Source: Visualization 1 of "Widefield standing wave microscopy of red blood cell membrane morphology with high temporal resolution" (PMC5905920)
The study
The authors place live mouse red blood cells on a mirror under a widefield fluorescence microscope. LED light (about 550 nm) reflects and interferes with itself, forming a standing wave whose bright planes (anti-nodes) lie parallel to the mirror, about 204 nm apart in the medium (4% BSA in PBS). They film the cells and reconstruct membrane shape by computer.

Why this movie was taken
It is the raw recording, before reconstruction, of the mirror-facing lower half of one cell. The plasma membrane is labelled with the dye DiI, shown in grey. Membrane at an anti-node is bright and membrane at a node is dark, so bright and dark bands act like contour lines of height above the mirror. No drug treatment is described; cells sit on poly-L-lysine under a coverslip. Single panel, 100x/1.4 oil objective, 30.30 frames per second, 1000 frames, about 33 s, with the time printed in seconds. Scale bar 2 µm.

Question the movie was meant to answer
How do the shape and position of the red blood cell membrane behave over time at this frame rate?

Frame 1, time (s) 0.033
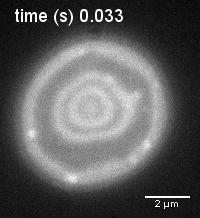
The system is a single live mouse red blood cell, essentially a bag of haemoglobin solution with no nucleus or organelles. Its shape depends on a DiI-labelled lipid bilayer tethered, through ankyrin-band 3 and actin-protein 4.1 junctions, to an elastic spectrin network. From other work, bilayer bending and spectrin shear elasticity, with the cell's large area for its volume, support a biconcave disc that can squeeze through capillaries. The membrane also flickers by tens of nanometres (30 to 74 nm in human cells, PMC4600712), driven by thermal motion and, more debatably, by ATP-dependent remodelling of the skeleton. The recording asks how the mirror-facing membrane moves on that timescale.

The cell now appears to be an intact, nearly round discocyte about 6 µm across. The mirror surface is itself a node (PMC4258645), so the broad dark zone is probably the lowest part of the disc, lying almost flat near the mirror. From there the membrane probably climbs both ways: outward to the bright outer ring, called the rim here, and inward to the outer dimple contour, both at the first anti-node. It climbs another 204 nm or so to the inner contour. One frame cannot prove that slope; it rests on the known biconcave shape. The dimple is not symmetrical: its outer contour juts toward the rim on one side, marking a local distortion. Bright spots on the rim may be dye-rich membrane or small vesicles.

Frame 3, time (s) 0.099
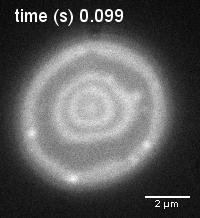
The cell keeps both its position and its shape over these 66 ms. The rim and its bright spots stay within about 10 nm, so the cell has neither drifted nor rolled. Both dimple contours sit at most about 35 nm closer to the dimple centre on the flank facing the broadest part of the dark zone. With neighbouring anti-nodes about 0.7 µm apart laterally, that would be a height change of 10 nm or so, dipping toward the mirror if the membrane rises toward the centre. A shift this small cannot be separated from noise in two single frames, so no flicker can be claimed yet. The dimple centre looks slightly brighter, also close to noise.

This steadiness sets a limit: within one 66 ms step the soft bilayer and spectrin sheet has not moved by tens of nanometres anywhere along these contours. The outward jut of the dimple is unchanged, so it does not come and go on this timescale, perhaps because a local skeletal defect or attachment holds it.

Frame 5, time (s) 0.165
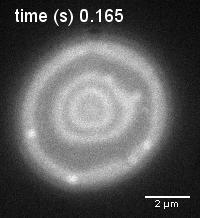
The dimple membrane has now flexed clearly on one flank, while the cell stays intact and anchored: the rim and its bright spots hold position. On the flank facing the broadest part of the dark zone, both dimple contours have moved outward together by about 60 to 90 nm. If the membrane rises toward the dimple centre, this flank has lifted by roughly 20 nm within 66 ms, keeping about the same steepness. On the jut side both contours have moved inward by 20 to 50 nm, a smaller dip. Opposite motion on two sides while the rim stays put means the dimple has tilted or bent within the cell, rather than the whole cell rising or falling.

At the dimple centre, the faint bright patch has dimmed, consistent with a height change of about 10 nm relative to the standing wave, though this is close to noise. The jut keeps its length, width and place within measurement error, so it did not take part visibly. Thermal bending of the bilayer and spectrin network, with viscous flow of the surrounding fluid and haemoglobin solution, would be enough; nothing here requires ATP-dependent forcing.

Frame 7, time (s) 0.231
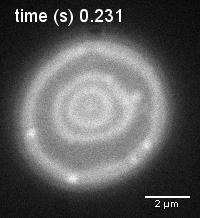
The dimple membrane keeps bending, and the active place has moved around it. The flank that bulged at 0.165 s has drawn back by about 30 to 45 nm, while the contours on the flank roughly opposite the jut have moved outward by about 50 nm, and up to 100 nm at the inner side of the outer contour. If the membrane rises toward the dimple centre, that flank lifted by 15 to 30 nm as the other sank by about 10 nm. The dimple's highest region has therefore probably shifted or tilted away from the jut.

The rim and its bright spots hold position, which argues against whole-cell drift or rolling. The jut and its notch show no change beyond noise. A bend that appears on one flank and is partly undone 66 ms later, as another flank rises, is what flicker should look like: several bending modes of the bilayer and spectrin sheet, each damped by viscous fluid on both sides. The driving force remains unresolved.

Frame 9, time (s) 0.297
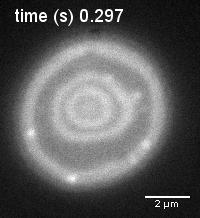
The dimple stays bent away from the jut, so the displacement seen at 0.231 s has lasted at least another 66 ms and grown a little. On the flank roughly opposite the jut, the contours now lie about 70 nm outside where they were at 0.165 s, a lift of about 20 nm if the membrane rises toward the centre, while the jut-side and opposite flanks lie slightly inward. The whole cell has also stepped sideways by about 25 nm, carrying all its rim spots together; that step does not account for the bend, which remains when positions are taken relative to the rim.

Opposite changes within one dimple favour local bending or tilting of the dimple over rise or fall of the whole cell. The jut looks slightly longer, but by no more than about 30 nm, close to the measurement error, so it shows no clear fluctuation of its own. A feature that stays put while the dimple around it moves could be a stiffened or pinned patch of spectrin skeleton, or a contact with the substrate.

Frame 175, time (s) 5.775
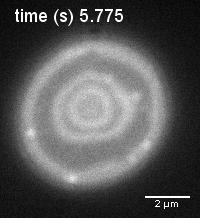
The cell has kept the same mean shape over about 5.5 s while its dimple goes on flickering around it. The bend away from the jut at 0.297 s has gone: contours on that flank have moved back inward by about 60 nm, so it was a passing fluctuation.

One small area did change for longer. The membrane between the jut and the rim, close to the mirror, was darker during the first second, then brightened within a few tenths of a second at about 1.1 s and stayed so for several seconds. If it lies just below the first anti-node, it lifted by roughly 10 nm, perhaps as a weak contact with the coated mirror loosened.

The jut keeps its site, bearing and shape. From other work, free bending fluctuations relax in about 0.1 s (PMC4600712), so the jut is probably held by the skeleton or by the substrate.

The rim spots have not spread. A DiI relative in red cells diffuses at about 0.08 µm²/s, with roughly half of it mobile (PMC11098875), which would still carry free dye over 1 µm in this time. Attached vesicles or trapped folds now seem likelier than open dye-rich patches, though an immobile patch is possible.

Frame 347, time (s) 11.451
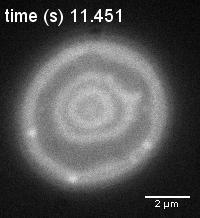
The cell has held its resting shape for another 5.7 s, with flicker continuing around a nearly unchanged mean. Averaged over a few seconds, each dimple contour keeps its mean radius to within about 15 nm, so the mean height there has changed by 5 nm or less.

A slower change does occur beside the base of the jut. From about 8 to 10 s the inner side of the outer contour dims there, and the dark gap between the two dimple contours becomes clearer. If the membrane rises toward the centre, this patch lifted by about 10 nm, and it did so over seconds rather than the tenths of a second typical of the flicker. A slow shift confined to one patch suggests local remodelling of skeleton or adhesion, though this is a guess. The jut itself keeps its shape.

The jut and rim spots keep their relative positions, so the membrane is not circulating around the cell. That fits an elastic spectrin network, which from other work has shape memory, although adhesion could also hold the jut.

There is no visible swelling, rounding or crenation. Glass and dye photo-oxidation can cause such changes in other preparations; the albumin here probably helps protect the discocyte.

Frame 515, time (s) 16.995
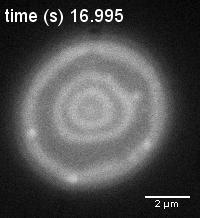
The cell is still at its resting shape after another 5.5 s, with its membrane flickering about the same mean and no progressive flattening or deepening of the dimple.

The most mobile membrane lies beside the base of the jut. There the inner side of the outer contour dimmed further, to its darkest at about 16 s, and was recovering by now. If the membrane rises toward the centre, it lifted by another 10 nm or so for about a second and then sank back. The near-mirror membrane between the jut and the rim dimmed briefly at about 16.6 s, so neighbouring patches do not simply move as one piece.

The jut keeps its bearing, length and width within error throughout. A still point next to unusually mobile membrane fits a soft sheet bending around a fixed constraint, though skeletal distortion and substrate contact remain indistinguishable.

The steady outline also gives no hint of large swelling or shrinkage. Red cells hold their volume using glycolytic ATP to run ion pumps, but pump failure acts over far longer times, so 17 s of stability does not test it.

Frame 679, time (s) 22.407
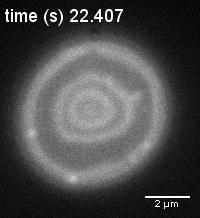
The cell still holds the same mean shape after another 5.4 s, with its membrane flickering about it. The rim, both dimple contours and the jut remain in place. The contours now sit slightly inward on the notch side and slightly outward on the far side, by about 30 nm, which is ordinary for this cell. Opposite shifts in different places again point to bending or tilting within the dimple. The patch beside the base of the jut regained its earlier brightness at about 18 s and has since begun to dim again, so it wanders over seconds.

The more telling point is that contour displacements have not accumulated over 22 s. A free sheet would wander, so something is pulling this membrane back, probably bilayer bending stiffness, spectrin elasticity and adhesion at the substrate together. Most of the flicker loses its memory within about 0.2 s, which fits elastic recoil against viscous fluid. The slower wandering beside the jut needs something with a longer memory, such as skeletal or adhesive rearrangement. Bounded motion shows a restoring force, but does not tell thermal from ATP-dependent forcing.

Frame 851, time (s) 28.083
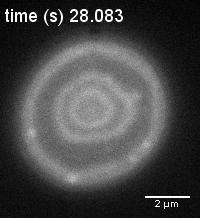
The cell keeps the same mean shape after another 5.7 s, but the membrane at the rim's inner corner has begun to move. This corner, on the notch side of the cell, was angular at 22.407 s; since about 27 s it has been filling in, and the rim's inner edge there now looks smoother. The bright rim spreads inward over membrane that had been near the mirror, so that membrane has probably risen toward the first anti-node, by roughly 5 nm averaged over a patch about 0.4 µm across. The rise has built up over about a second, slower than ordinary flicker, and the rim's outline and attached spots stay put, so only the sloping wall between rim and dark zone has flexed. Fluid entering a narrow gap, or a weak contact with the mirror letting go, could do this; neither is visible.

The dimple contours lie within their usual range. The patch beside the base of the jut stayed dim from about 23 s and is brightening again now, so if the membrane rises toward the centre it is sinking back to where it began. Elsewhere the rim fluctuates about half as much as the dimple, probably because strong curvature or adhesion supports it.

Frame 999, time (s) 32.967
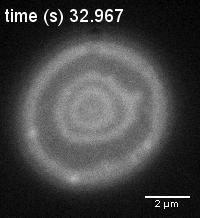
The cell ends the recording at the same mean shape, after one more local excursion. The membrane at the rim's inner corner went on filling, was most displaced at about 29.5 s, and fell back within about half a second, so the corner is angular again. The peak lift was roughly 10 nm over the patch. Its slow rise and quick return suggest membrane that was held or pushed away from its resting bend and then released, though the cause is not visible. The corner appears to be the resting shape there rather than a bend that flicker makes.

The gap between the contours beside the jut is less distinct than at 28.083 s. That patch has returned to about its brightness in the first seconds, so the slow lift that began around 9 s was reversible. The jut is unchanged.

The whole cell has jittered sideways throughout, by about 25 nm and mainly along one line, probably stage vibration; shape changes relative to the rim are the safer evidence.

Overall, the bilayer and skeleton fluctuate locally around a stable shape. Thermal forcing would suffice, but without ATP depletion an active contribution remains possible; other work disagrees on it (PMC3416845, PMC4600712).

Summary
A red cell has no nucleus or organelles. Its shape depends mainly on a lipid bilayer coupled to an elastic spectrin network, with cell volume and here substrate adhesion as further constraints. DiI membrane brightens near anti-nodes, so its contours report height. From 0.033 to 32.967 s, this cell remains an intact discocyte about 6 µm across, with a bright rim, a dark zone probably lying nearest the mirror, a dimple, and a local jut at the dimple's edge. The dimple flickers about that shape. Its contours move sideways by about 10 to 20 nm (root mean square, after allowing for noise), or roughly 3 to 7 nm in height over patches of about 0.25 µm, and mostly forget a displacement within about 0.2 s. The largest bend, about 75 nm sideways or 20 nm in height, is the one at 0.297 s. The rim's inner edge moves about half as far sideways, and the jut not measurably. Slower local changes also occur: membrane between jut and rim lifts at about 1.1 s; a patch beside the jut's base shifts at about 9 s and returns after 28 s; and the rim's inner corner fills from 27 s and springs back just after 29.5 s. Overall dimming by about a quarter is probably bleaching. Thermal forcing with elastic recoil would suffice, but an active contribution remains possible.

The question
The movie answers the question well for position and partly for shape. The cell holds its place for 33 s, apart from a sideways jitter of about 25 nm (at most about 0.1 µm), mainly along one line and probably stage vibration. Its mean contours stay within about 15 nm, as 0.033, 5.775, 22.407 and 32.967 s illustrate. Around that mean, fluctuations beyond image noise are concentrated on the contour flanks, as height changes should be; the shifting bend from 0.165 to 0.297 s is the clearest example. Heights here come from contour spacing and assume that the membrane rises toward the dimple centre, and 33 ms exposures blur faster motion, so they are estimates and probably low. A fixed-cell control, which strongly suppressed flicker in other work (PMC3416845), would confirm them. The movie cannot reveal the driving force or the upper membrane's behaviour.

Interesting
First, the jut keeps its shape for 33 s, while the membrane beside its base is among the most mobile in the cell. It may mark a skeletal defect or a substrate attachment around which the sheet bends. Its stillness is clear; its cause is unknown. Imaging lower-membrane contact and labelled spectrin, then detaching the cell or varying poly-L-lysine, could separate these.

Second, the rim's inner corner fills over about two seconds, peaks near 29.5 s and returns within half a second. The slow rise and quick return differ from ordinary flicker and could reflect a weak contact releasing and re-forming. I am sure of the event, much less of the cause; it happened once. Longer recordings of many cells at different adhesion strengths would test this.

Third, the rim spots stay compact and bleach nearly in step with the rim: their brightness relative to neighbouring rim changes by 3% or less. A DiI relative diffuses slowly in red cells and about half of it is mobile (PMC11098875), so the spots are probably attached vesicles, folds or immobile patches rather than free dye. Photobleaching one spot and measuring recovery, with electron microscopy, would distinguish these.

